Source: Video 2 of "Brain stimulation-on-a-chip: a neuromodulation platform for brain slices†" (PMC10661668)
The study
The authors build a silicone microfluidic chamber that applies direct current electric fields (dcEFs) to mouse brain slices, and test it with live imaging, staining and electrophysiology.

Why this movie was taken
It shows calcium imaging inside the chamber with and without stimulation. The slices are organotypic entorhinal-hippocampal cultures from wild-type mice, transfected with an AAV (hSyn1 promoter) carrying the calcium sensor GCaMP6f (green, brighter when calcium rises) and nuclear dTomato (red, labelled tdTomato, marks transfected neurons). Left panel: pulsed dcEF, with "- → +" printed beside the label, presumably the field polarity. Right panel: sham. The protocol is 140 mV/mm, 100 pulses of 0.1 s with 0.5 s rests. Confocal imaging, 10x water-immersion objective. A clock in seconds is printed; the movie opens with a title card. The paper gives 120 ms between frames for its CA1 recordings, but this wider view may differ. Whether both panels show the same slice is not stated. Scale bar 200 µm.

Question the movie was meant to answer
Does calcium signal in the slice differ between pulsed field and sham, and if so, when and where?

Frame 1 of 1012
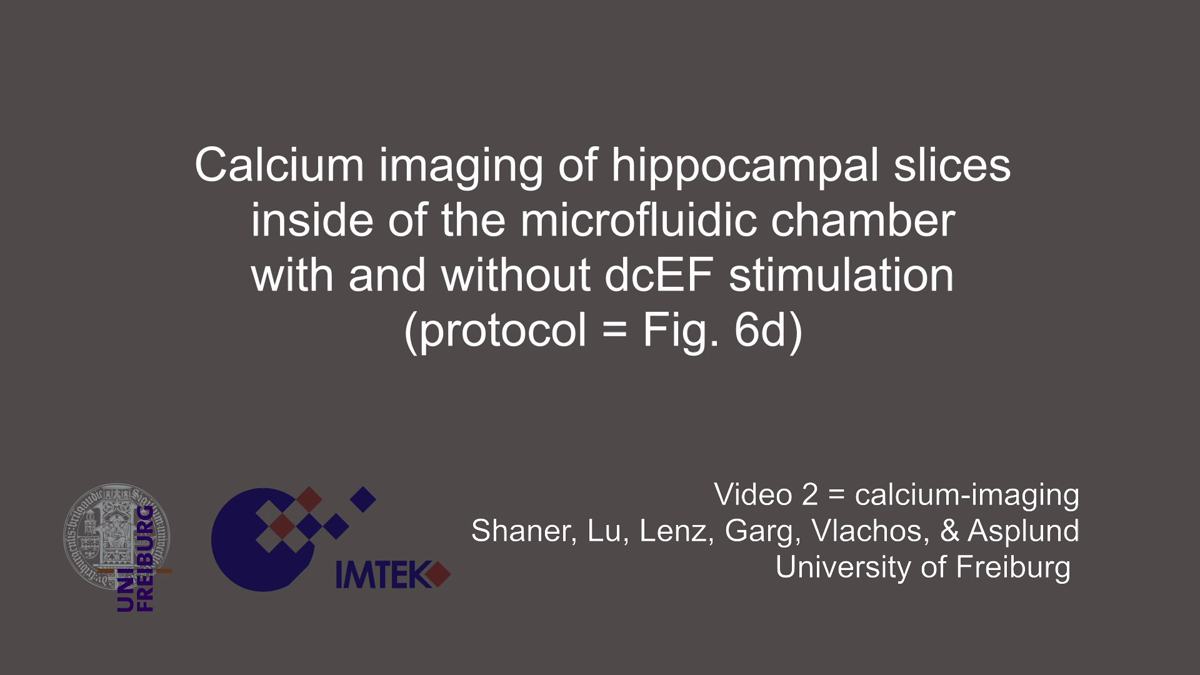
The system is a living hippocampal circuit kept in culture: dentate granule cells excite CA3 pyramidal cells, which excite one another and CA1, while entorhinal cortex supplies the main input and local interneurons restrain the whole loop. Organotypic slices keep much of this wiring, and in such cultures recurrent connections often support spontaneous population bursts, so activity without a field would not be surprising. When a neuron spikes, voltage-gated channels and NMDA receptors admit calcium; GCaMP6f binds it and brightens within tens to hundreds of milliseconds, then fades more slowly, so it reports mostly spiking and smears bursts together. Nuclear tdTomato marks which neurons were transfected, whatever their activity.

The experiment asks whether 0.1 s pulses at 140 mV/mm recruit this network. A uniform field polarizes elongated neurons along their axis, depolarizing the end nearer the negative pole and hyperpolarizing the other. Published work puts membrane polarization at up to about 0.2 mV per V/m [PMC3704781], so 140 V/m could in principle shift a well-aligned cell by tens of millivolts. One CA1 model needs roughly 160 to 170 mV/mm to fire from rest [PMC5468310]. This is therefore a strong field near firing threshold, and cells receiving synaptic drive could be tipped over; orientation should matter. Pulses every 0.6 s would last about a minute.

The frame is only a title card announcing recordings with and without dcEF, so it shows no tissue and the slice's baseline state remains unknown.

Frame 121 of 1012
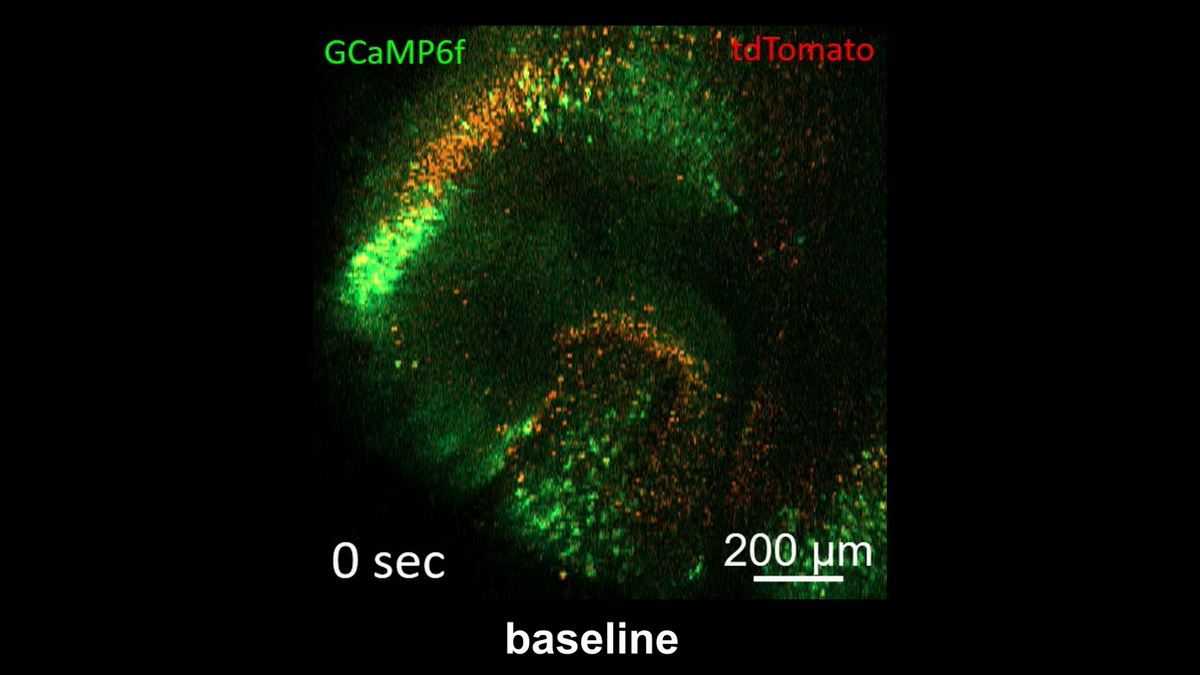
The slice is now visible before stimulation, and its neurons already differ in GCaMP6f brightness by region. The outer arc is probably the pyramidal cell layer, with CA1 along much of it. The thinner inner arc is probably the dentate granule cell layer, bordering scattered hilar or CA3 neurons.

The far end of the outer arc, perhaps near CA2/CA3, shines strongly in GCaMP6f, whereas the adjacent stretch and most of the inner arc are dominated by nuclear tdTomato. Those dimmer neurons are therefore transfected but report little calcium. If one virus supplies both proteins, as stated, the bright group probably has higher resting calcium or is caught in a burst; uneven expression, sensor buildup in stressed cells or depth could also explain it.

With the clock at 0 s, this single baseline view cannot separate firing from steady brightness. Any field response must be judged against each region's own starting level.

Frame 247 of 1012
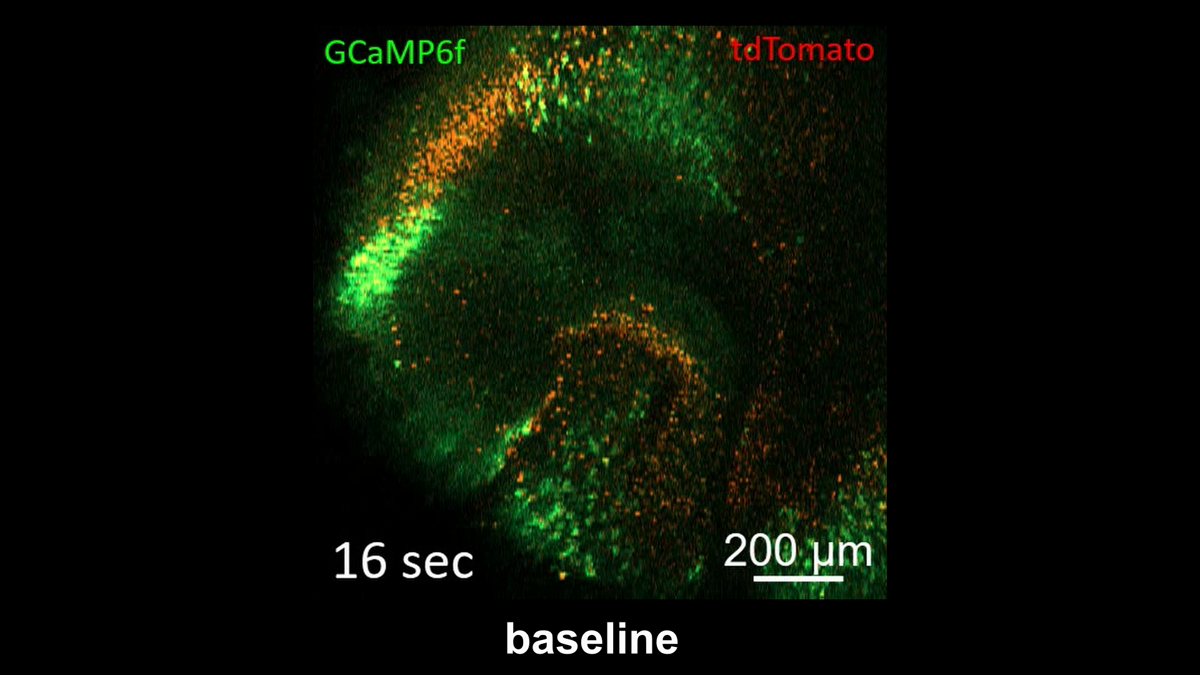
Before any field, the network stays quiet as a population, but it is not silent. Over 16 s no region brightens together, yet a few pyramidal-layer neurons show individual calcium transients. Two neurons in the tdTomato-rich stretch are bright at 0 s and lose about a third of their GCaMP6f signal within one to three seconds, while their nuclear tdTomato stays steady; they had probably just fired, and the calcium was being pumped out. Another neuron nearer the bright end brightens briefly at about 6 s and fades over a few seconds. These isolated events show that the sensor can report spiking here and that some cells reach threshold on their own.

The bright end of the pyramidal layer keeps its glow throughout, which weakens the idea that it was caught in a burst and favours lastingly raised calcium, tonic firing or heavier indicator expression. Just inside it, one of a pair of neurons dims over the first 8 s or so, but its tdTomato falls as well, so a slight focus shift explains that loss better than calcium clearance.

Synapses and inhibition are therefore letting single cells fire without a spreading burst, which gives a reference for the field.

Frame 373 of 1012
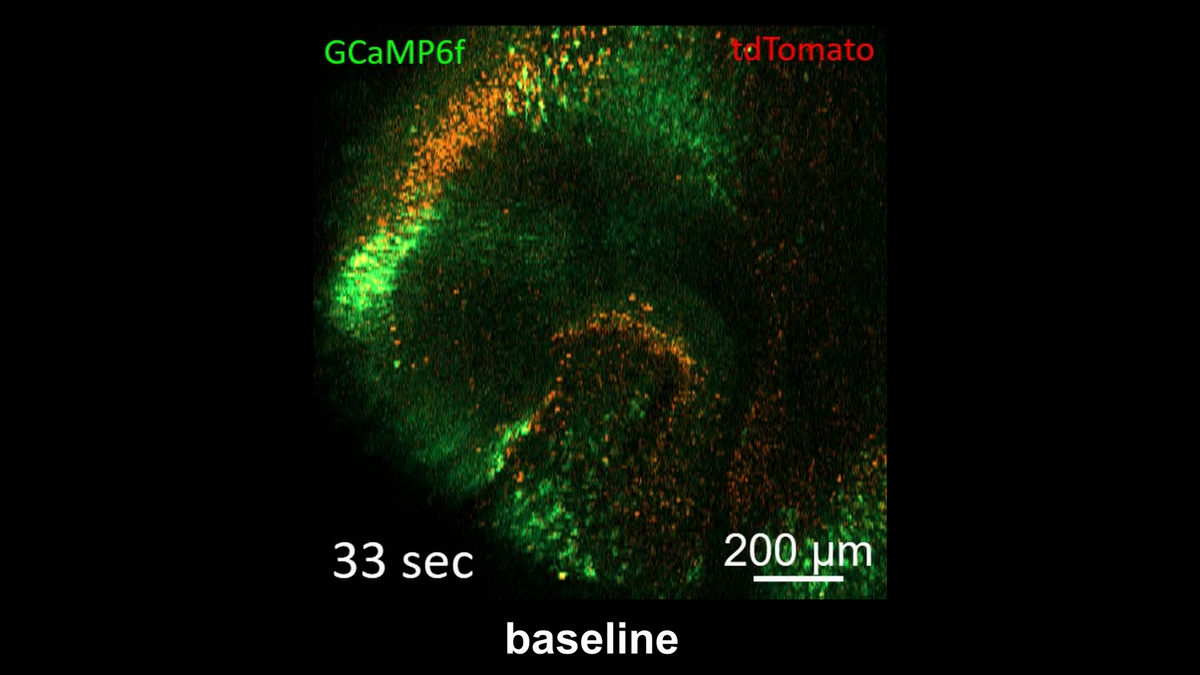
The network remains in its quiet baseline state: from 16 to 33 s no region shows a shared GCaMP6f rise. The same pyramidal-layer neuron that brightened before does so again, rising by roughly half at about 18 s and fading over some 4 s, with a smaller rise near 25 s. Its neighbours do not follow, so this is isolated firing, perhaps of an intrinsically active cell or one with strong local input.

Slow changes also run through the tissue. The bright end loses a few percent of its signal, while the band in the dendritic layer and the pyramidal flank along the slice edge brighten gradually. These smooth trends fit a slowly moving focal plane better than firing. The persistent glow of the bright end further favours lastingly high calcium, tonic firing or heavy indicator expression over a burst.

The recurrent excitation among pyramidal cells is probably being held below the point where it spreads, by inhibition or by too little synaptic drive, although sparse single spikes could go unseen. The quiet rules out population bursts every few seconds, but not ones a minute or more apart. A single wave during the field could therefore still be spontaneous; activity repeated with the pulses would be stronger evidence.

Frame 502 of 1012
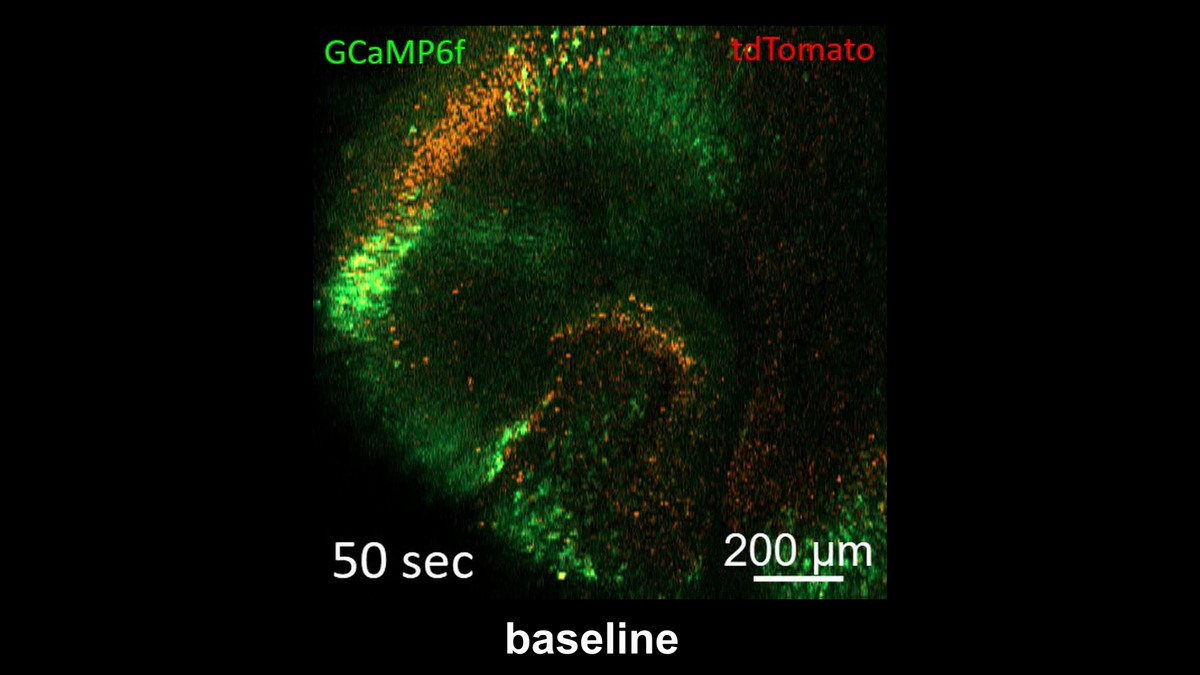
The network stays quiet through 50 s, with no GCaMP6f rise shared across the pyramidal layer, the dentate arc or the hilar or CA3 neurons. The one repeatedly active pyramidal-layer neuron fires its largest transient yet at about 37 s, rising by more than half and fading over 5 to 6 s, and again the cells around it do not join in. Excitation from a single neuron is not spreading here.

The other changes are slow and smooth. The surviving neuron of the pair inside the bright end loses about a third of its signal by 50 s, and its nuclear tdTomato falls alongside. The bright end looks patchier, the band in the dendritic layer stands out more, and the pyramidal flank along the slice edge brightens in both GCaMP6f and tdTomato. Since tdTomato does not follow activity, the focal plane is probably sliding through the tissue, and these changes should not be read as calcium. A field response should accordingly be fast and shared by many cells to be convincing.

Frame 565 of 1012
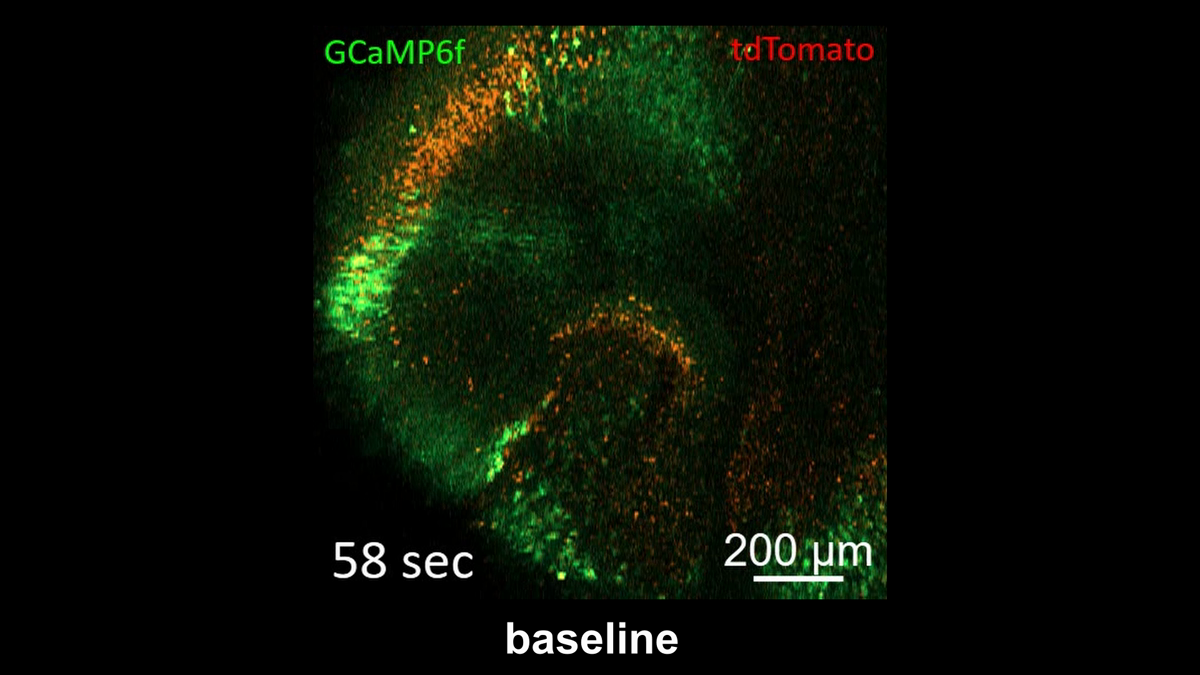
The network stays in the same quiet state from 50 to 58 s. GCaMP6f shows no shared rise in the pyramidal layer, the dentate arc or the hilar and CA3 neurons, and the repeatedly active pyramidal-layer neuron is silent in this stretch. The differences between regions persist.

The slow drift continues. The tdTomato nuclei have shifted by about 4 µm since the start, and their pattern keeps departing from its first state, so a somewhat different plane is now in view. The bright end has lost roughly a sixth of its GCaMP6f signal over the minute, smoothly and without its tdTomato falling, so drift, bleaching or slowly falling calcium could each contribute.

The cells have now gone nearly a minute without a population burst, about as long as the planned pulse train. Recurrent excitation is therefore probably staying below the point where it recruits the whole circuit, though bursts rarer than one a minute and sparse spikes remain possible. A widespread rise early in the field, repeated with the pulses, would stand out clearly from this baseline.

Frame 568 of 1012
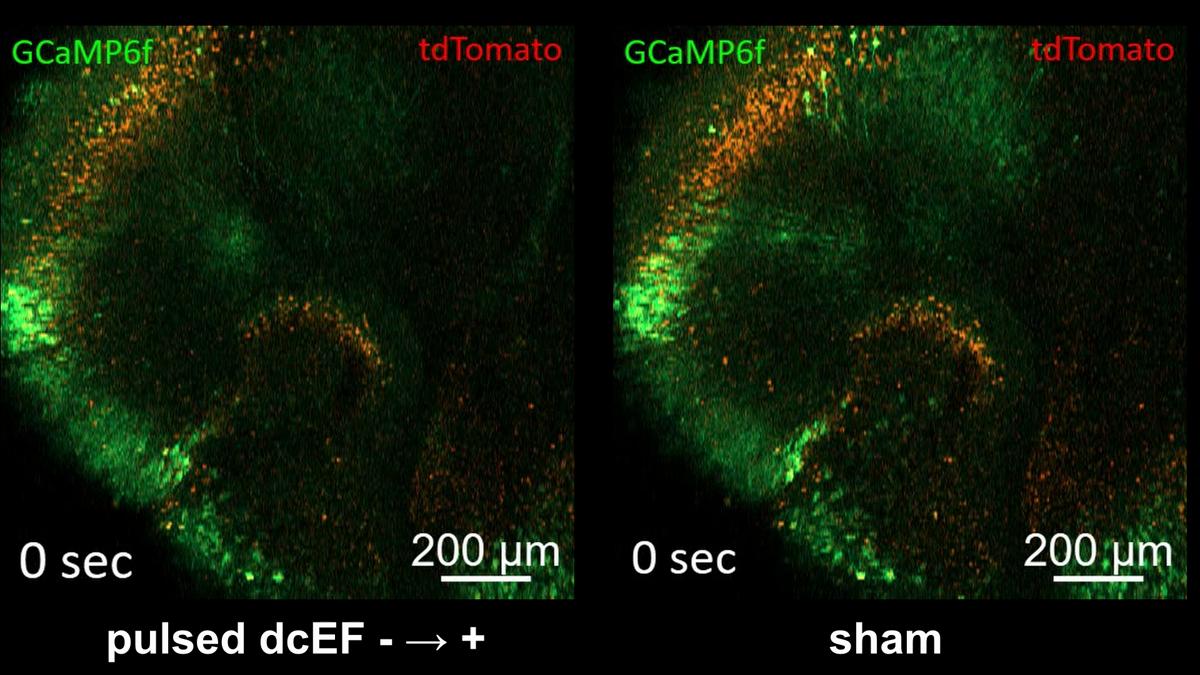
The two recordings open on the same circuit at slightly different depths, and a single image of each cannot yet show whether calcium is rising. Their pyramidal arc, dentate arc and bright cell group match the baseline, so all three almost certainly show one slice. Sham takes up closely where the baseline ended, and its bright pyramidal group is still bright, which again suggests a lasting state rather than a burst.

In the pulsed recording, tdTomato nuclei in the pyramidal layer are sparser. Since tdTomato does not follow activity, a further shift of plane explains that better than the field. The GCaMP6f in the deep dendritic layer differs too: it is a compact patch instead of a band, and a faint curved strip of neuropil beyond the dentate gyrus is visible that sham lacks. Depth could explain these, but they could also be neurites already taking up calcium, so each recording must be judged against its own course.

If the arrow shows direction in the tissue, pyramidal cells along the outer flank have somata toward the negative pole and apical dendrites toward the positive pole. That should depolarize their somata, so they may respond first, with recurrent synapses perhaps spreading the activity.

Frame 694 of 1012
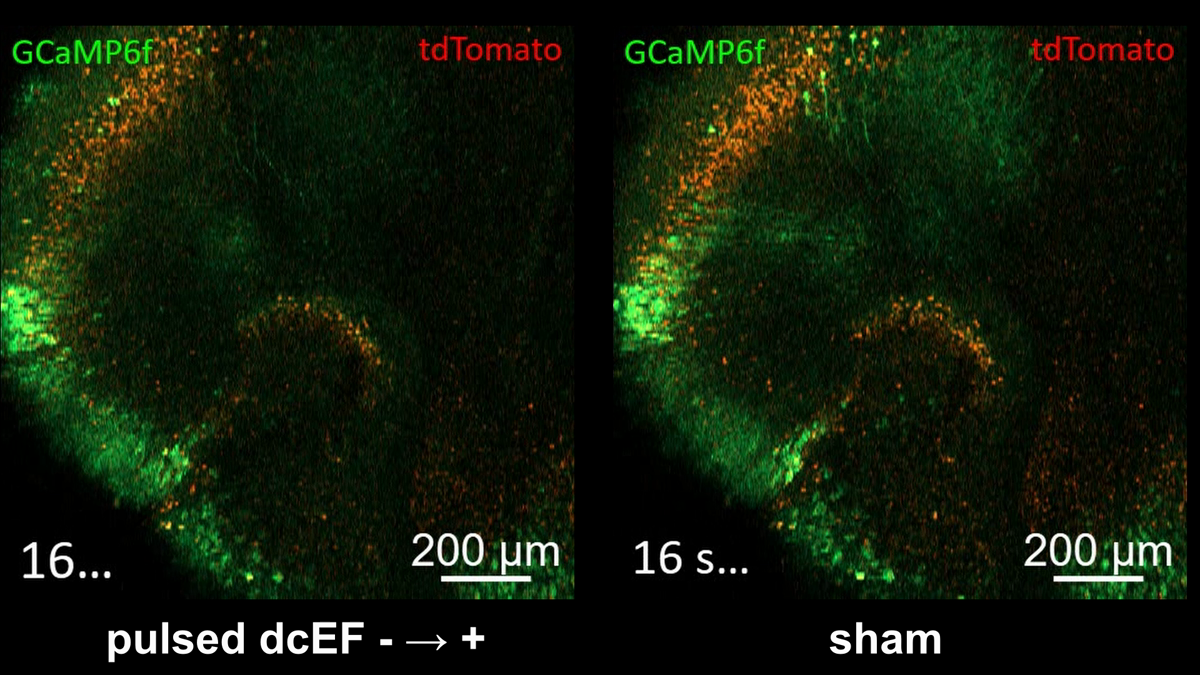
Neurites over a wide part of the circuit now take up calcium together, again and again, in the pulsed recording. The deep dendritic layer between the pyramidal arc and the dentate arc flashes in GCaMP6f at about 4.5, 7, 8.5, 11, 14 and 15 s, with weaker flashes between. Each strong flash roughly doubles the local signal, lasts about one image (some 0.6 s) and then falls back. A curved strip of neuropil beyond the dentate gyrus, probably on the subicular or entorhinal side, flashes in near-perfect step, and the pyramidal layer's neuropil rises a few percent with it. Nuclear tdTomato does not flash, so movement or illumination cannot explain it, and sham changes only slowly.

Scattered pyramidal somata, probably CA1, also respond: about a dozen transients appear by 16 s, some nearly doubling a cell's GCaMP6f and fading over 2 to 4 s. They come one cell at a time and are not tightly tied to the flashes, as if the field and its synaptic consequences push individual neurons over threshold at different moments. The bright pyramidal group shows little added response.

The patch probably lies where CA1 apical dendrites meet incoming axons. Axon terminals polarize several times more than somata in uniform fields [PMC10842743], so they may be recruited first, releasing transmitter onto these dendrites. Flashes often fall in every second image, about two pulse intervals apart; the network may answer alternate pulses, or imaging near the pulse rate may make it look so.

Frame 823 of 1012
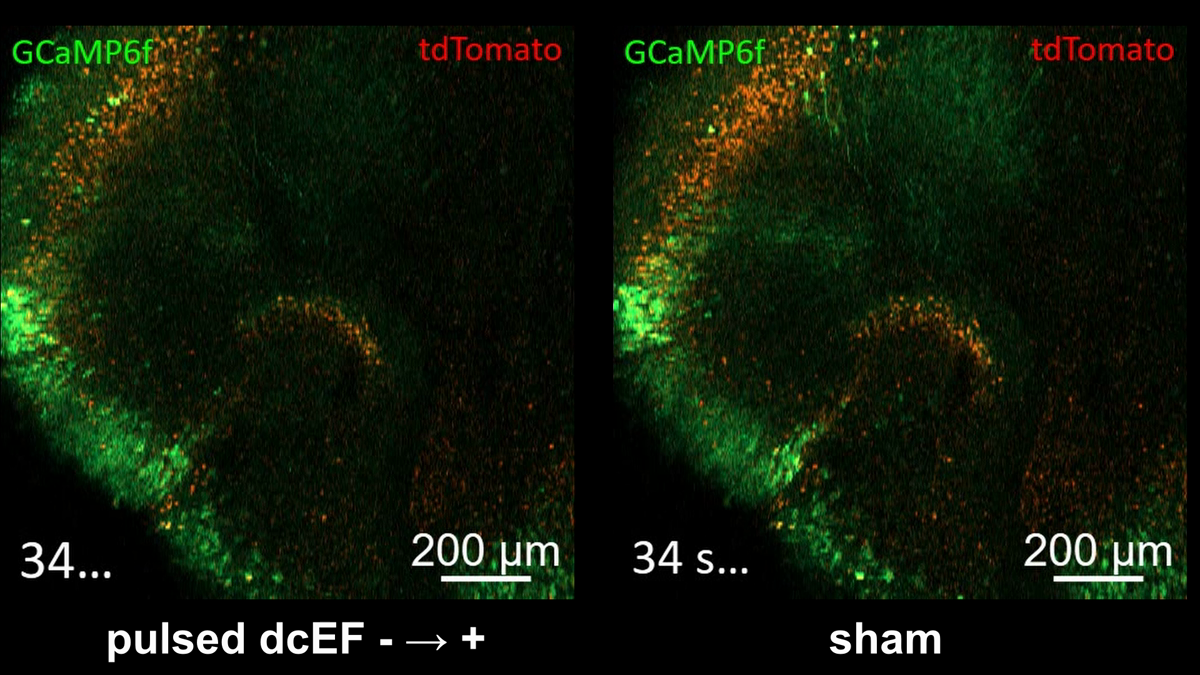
The pulsed recording stays active, with calcium entering neurites in clusters and individual pyramidal cells firing more than before. The deep dendritic patch, whose bright core is about 100 µm across, is weak from 17 to 22 s. It then flashes at about 23, 24 and 25 s, pauses, and flashes again near 31.5 and 33 s, each strong one close to doubling its GCaMP6f. The strip of neuropil beyond the dentate gyrus flashes at the same moments, so the activity is shared across distant parts of the circuit. The sham band only drifts down slowly.

About twenty transients appear in single cells, nearly all in the upper pyramidal layer and most frequent between 25 and 34 s. Some neurons fire once and others repeatedly, each fading over 2 to 4 s, while tdTomato stays steady. Sham shows none by the same measure. The field thus seems to raise firing in scattered cells, not to trigger one all-or-none burst; inhibition, or differences in orientation and resting potential, probably decide which cells reach threshold.

Because hSyn1 restricts the sensor largely to neurons, the patch is probably axon terminals and dendrites of many neurons acting together. Pauses of several seconds between clusters could reflect transmitter depletion or inhibition building up and recovering, or a slow beat between imaging and pulse timing.

